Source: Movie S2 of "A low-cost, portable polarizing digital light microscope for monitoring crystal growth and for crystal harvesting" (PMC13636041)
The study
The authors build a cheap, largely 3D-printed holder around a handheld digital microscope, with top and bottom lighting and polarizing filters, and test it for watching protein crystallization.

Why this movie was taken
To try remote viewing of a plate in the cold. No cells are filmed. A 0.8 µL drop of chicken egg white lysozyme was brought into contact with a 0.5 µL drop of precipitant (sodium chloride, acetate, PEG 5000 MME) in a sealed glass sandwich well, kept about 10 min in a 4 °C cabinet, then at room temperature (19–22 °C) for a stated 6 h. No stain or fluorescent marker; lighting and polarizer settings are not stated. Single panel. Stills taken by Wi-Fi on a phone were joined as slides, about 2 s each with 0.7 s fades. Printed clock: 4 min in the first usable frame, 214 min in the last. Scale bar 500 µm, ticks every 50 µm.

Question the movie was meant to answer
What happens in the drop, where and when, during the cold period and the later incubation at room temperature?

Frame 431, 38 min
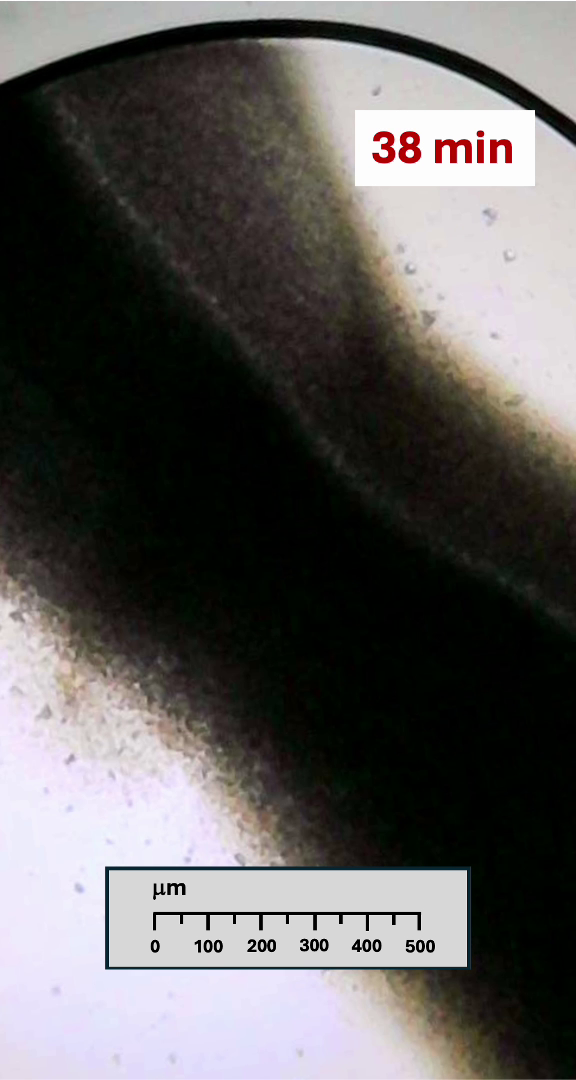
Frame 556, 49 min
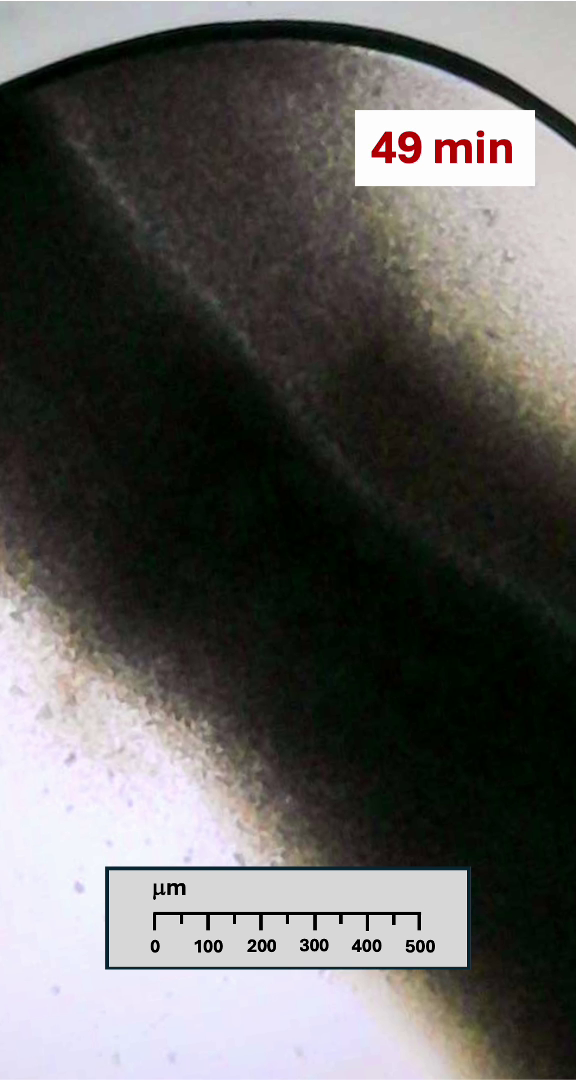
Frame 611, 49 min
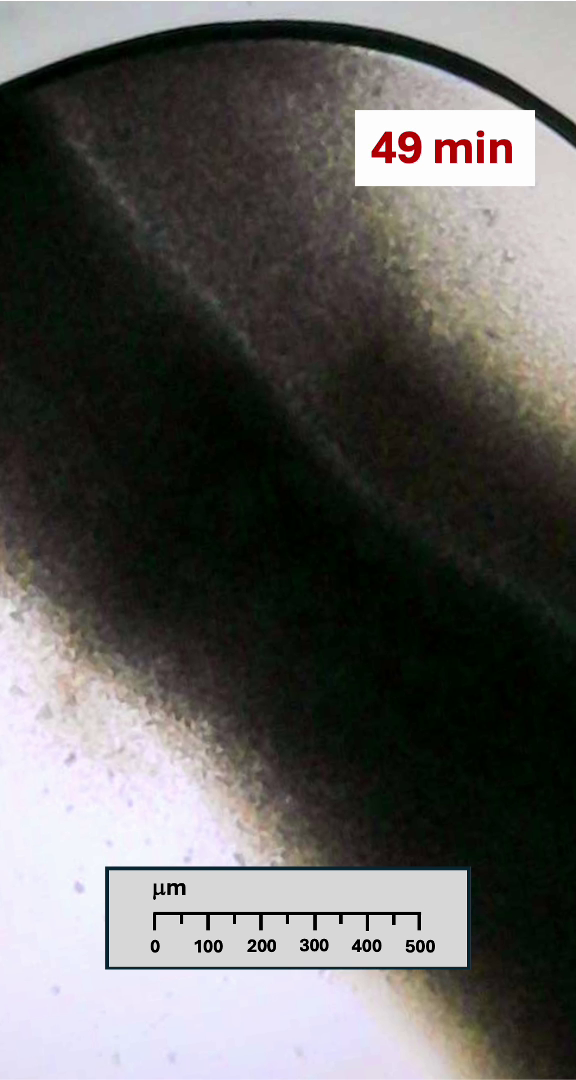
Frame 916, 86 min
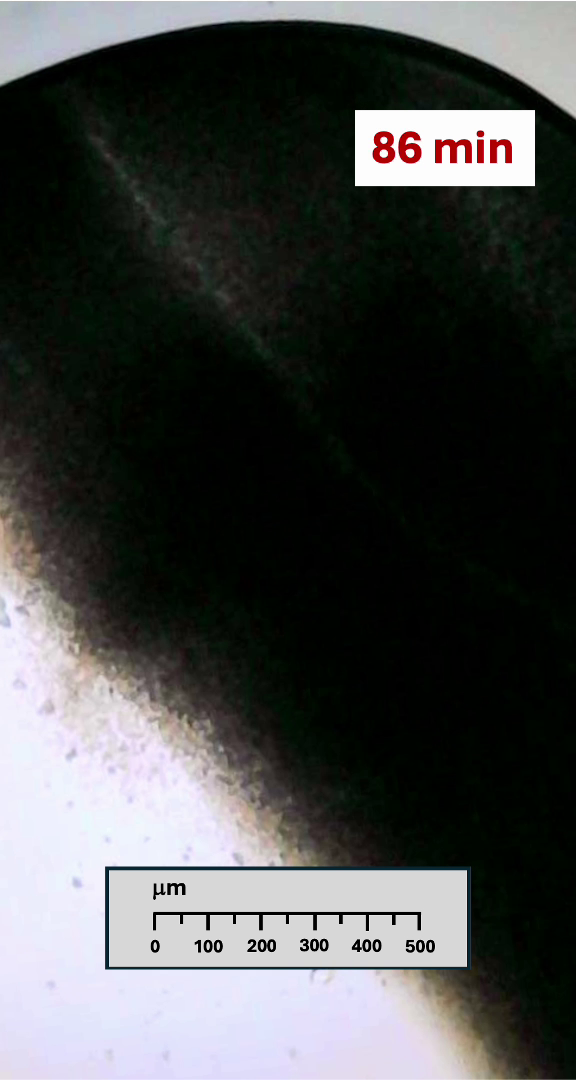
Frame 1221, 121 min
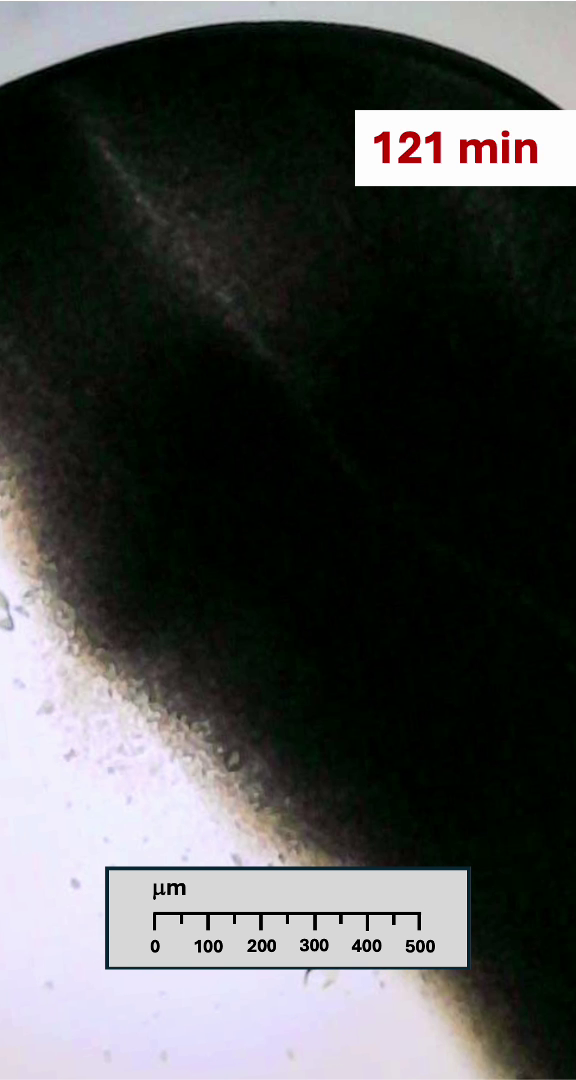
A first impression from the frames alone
The last dense streak to dissolve lies close to the seam left about 90 min earlier. Frames: the opaque margin halts and coarsens at 24-35 min, becomes a pale seam at 38 min that stays in place, and at 126 min the sharp dark edge of the most persistent streak follows nearly the same curved path, to within roughly 50 µm by eye. Inference: the halted margin may mark a lasting difference in salt, PEG or protein that neither diffusion nor later precipitation erased, so material beside it stays stable longest. It could also simply be the thickest or coarsest deposit. The field shifts slightly between stills, so the match needs registration.

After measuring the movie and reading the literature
Last cloudy streak lies where precipitation had stalled
In the one lysozyme drop filmed while turning cloudy and then clearing, the darkest leftover streak lay within about 30 µm of the line where the cloud's edge had stalled about 100 minutes earlier, for a reason the movie cannot settle.

This rests on one drop, one clearing event and one intermediate still. A drop of lysozyme touched to salt and PEG turned cloudy, stayed opaque until 123 min on the clock, and was clear by 129 min. The first reader noticed that the dark streak left at 126 min seemed to follow a pale line formed much earlier.

That observation survives alignment to about a pixel. The cloud's outer edge advances 192 µm between 19 and 24 min, then at most 6 µm per interval from 27 to 35 min. A second wave appears beyond it by 38 min, and the old edge remains as a pale seam, fixed to about 10 µm until 121 min, with weaker late registration. The residual ridge lies 25 µm inside the seam along roughly 600 µm, and 5 µm from the margin's 24 min position. No line is seen there before the precipitate or after it, which argues against a scratch.

Several results narrow the claim. Edges in this drop are nearly parallel, so only the offset counts, with roughly a 6% chance for one randomly placed ridge. Half the seam has no streak. A second streak matches no sampled edge, and the inner edge, also nearly stationary, left nothing. So 1 of 2 streaks and 1 of 2 stalled edges fit.

The cause is open. The plain idea that the most heavily loaded places clear last works at field scale: darkness at 123 min predicts residue at 126 min with rank correlation 0.77. It fails locally. Before clearing, the darkest strip lies more than 100 µm from the seam, not 25 µm inside it, and nearness to the seam predicts residue even after allowing for darkness (partial 0.44 to 0.69). These images are almost black and the camera adjusts its own contrast, so the local test is weak in both directions. I still favour a heavier or more compact deposit behind the stalled edge, at about 45%. A lasting composition step is possible, but nothing measures it.

The paper reports a spreading band that disappeared at room temperature, and nothing I read on the seam, halt or streak; its main figures could not be opened. The uncooled movie never clouds in the stills sampled, so the match cannot be retested. The nearest work opened shows bands and depletion zones in thin liquid layers. What remains new is small: where the last residue sat, in one drop.

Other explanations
1. A lasting salt, PEG or protein step makes material beside the old margin stable longer, as the first reader proposed. About 27%. For: drops were mixed passively; nearness to the seam predicts residue beyond darkness. Against: composition was never measured; half the seam has no streak; the nearly stationary inner margin left none. Needed and not possible here: dye or Raman map, premixed control.

2. Coincidence among parallel bands. About 15%. For: one drop, one still, parallel margins, and the second streak matches nothing. Against: tight offset (sd 7-8 µm), about 6% by position.

3. Grain size or compaction at the stalled edge slows dissolution. About 10%. For: the margin looks grainy at 30-35 min, and this would not require the ridge to be darkest beforehand. Against: the visible grains lie at the seam, outside the ridge; the images cannot size them.

4. Fixed scratch, contact line, drift or repeated frame. Under 2%: no line at 4, 13, 129 or 132 min, and the match survives registration.

5. Temperature gradient on warming. May modify the pattern; would not by itself follow the seam. Untested, as temperature is not recorded in the frames.

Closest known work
Nearest: PMC11089569 (opened, passages). Periodic precipitation in a thin liquid layer between plates: a band grows, a depletion zone forms in front of it, then the next band appears. Same halt, gap and second precipitation; differs in using inorganic salts and ZIF-8, and the passages read describe no redissolution. What is left as new: where the last residue sits during clearing relative to the stalled edge, in one lysozyme drop.

PMC13636041 (opened): same movie; reports the band and its disappearance, not the spatial match.

PMC3627410 (opened, passages): Liesegang-like banding of Toll and lysozyme crystals in gelled capillaries. Same protein among those tested; differs in gel, malonate, weeks, and no precipitate between lysozyme crystals.

PMC12155984 (opened, passages): lysozyme-NaCl cooled to phase-separate, then warmed to dissolve the protein-rich liquid while crystals grow. Same cool-and-clear cycle; differs in starting from a homogeneous solution, with no spatial map in the passages read.

PMC12704908 (search abstract only): Liesegang patterns between glass plates, dependence on gap.

PMC8069402 (search abstract only): in a Fe-Zn alloy, dissolution left a solid solution reflecting the former lamellae; a related 'memory' idea in another material.

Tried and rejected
Simple ring-edge or patch alignment was contaminated by the overlaid scale bar; replaced by debris fits excluding it. A free similarity fit of 123 min extrapolated by tens of pixels; replaced by a rigid fit with the ring. The first automatic trace of the second streak jumped onto crystals; replaced by path tracing on a high-pass image, still unreliable at its lower end. Shape correlation rejected as evidence, since all margins are parallel. 'Every stalled or earlier margin leaves a streak' failed. 'The seam is a clear gap at 126 min' failed: gray 52, inside the streak's flank. 'The ridge was the darkest strip before clearing' failed, within the limits of near-black images; this lowered my leading explanation from about 60% to 45%.

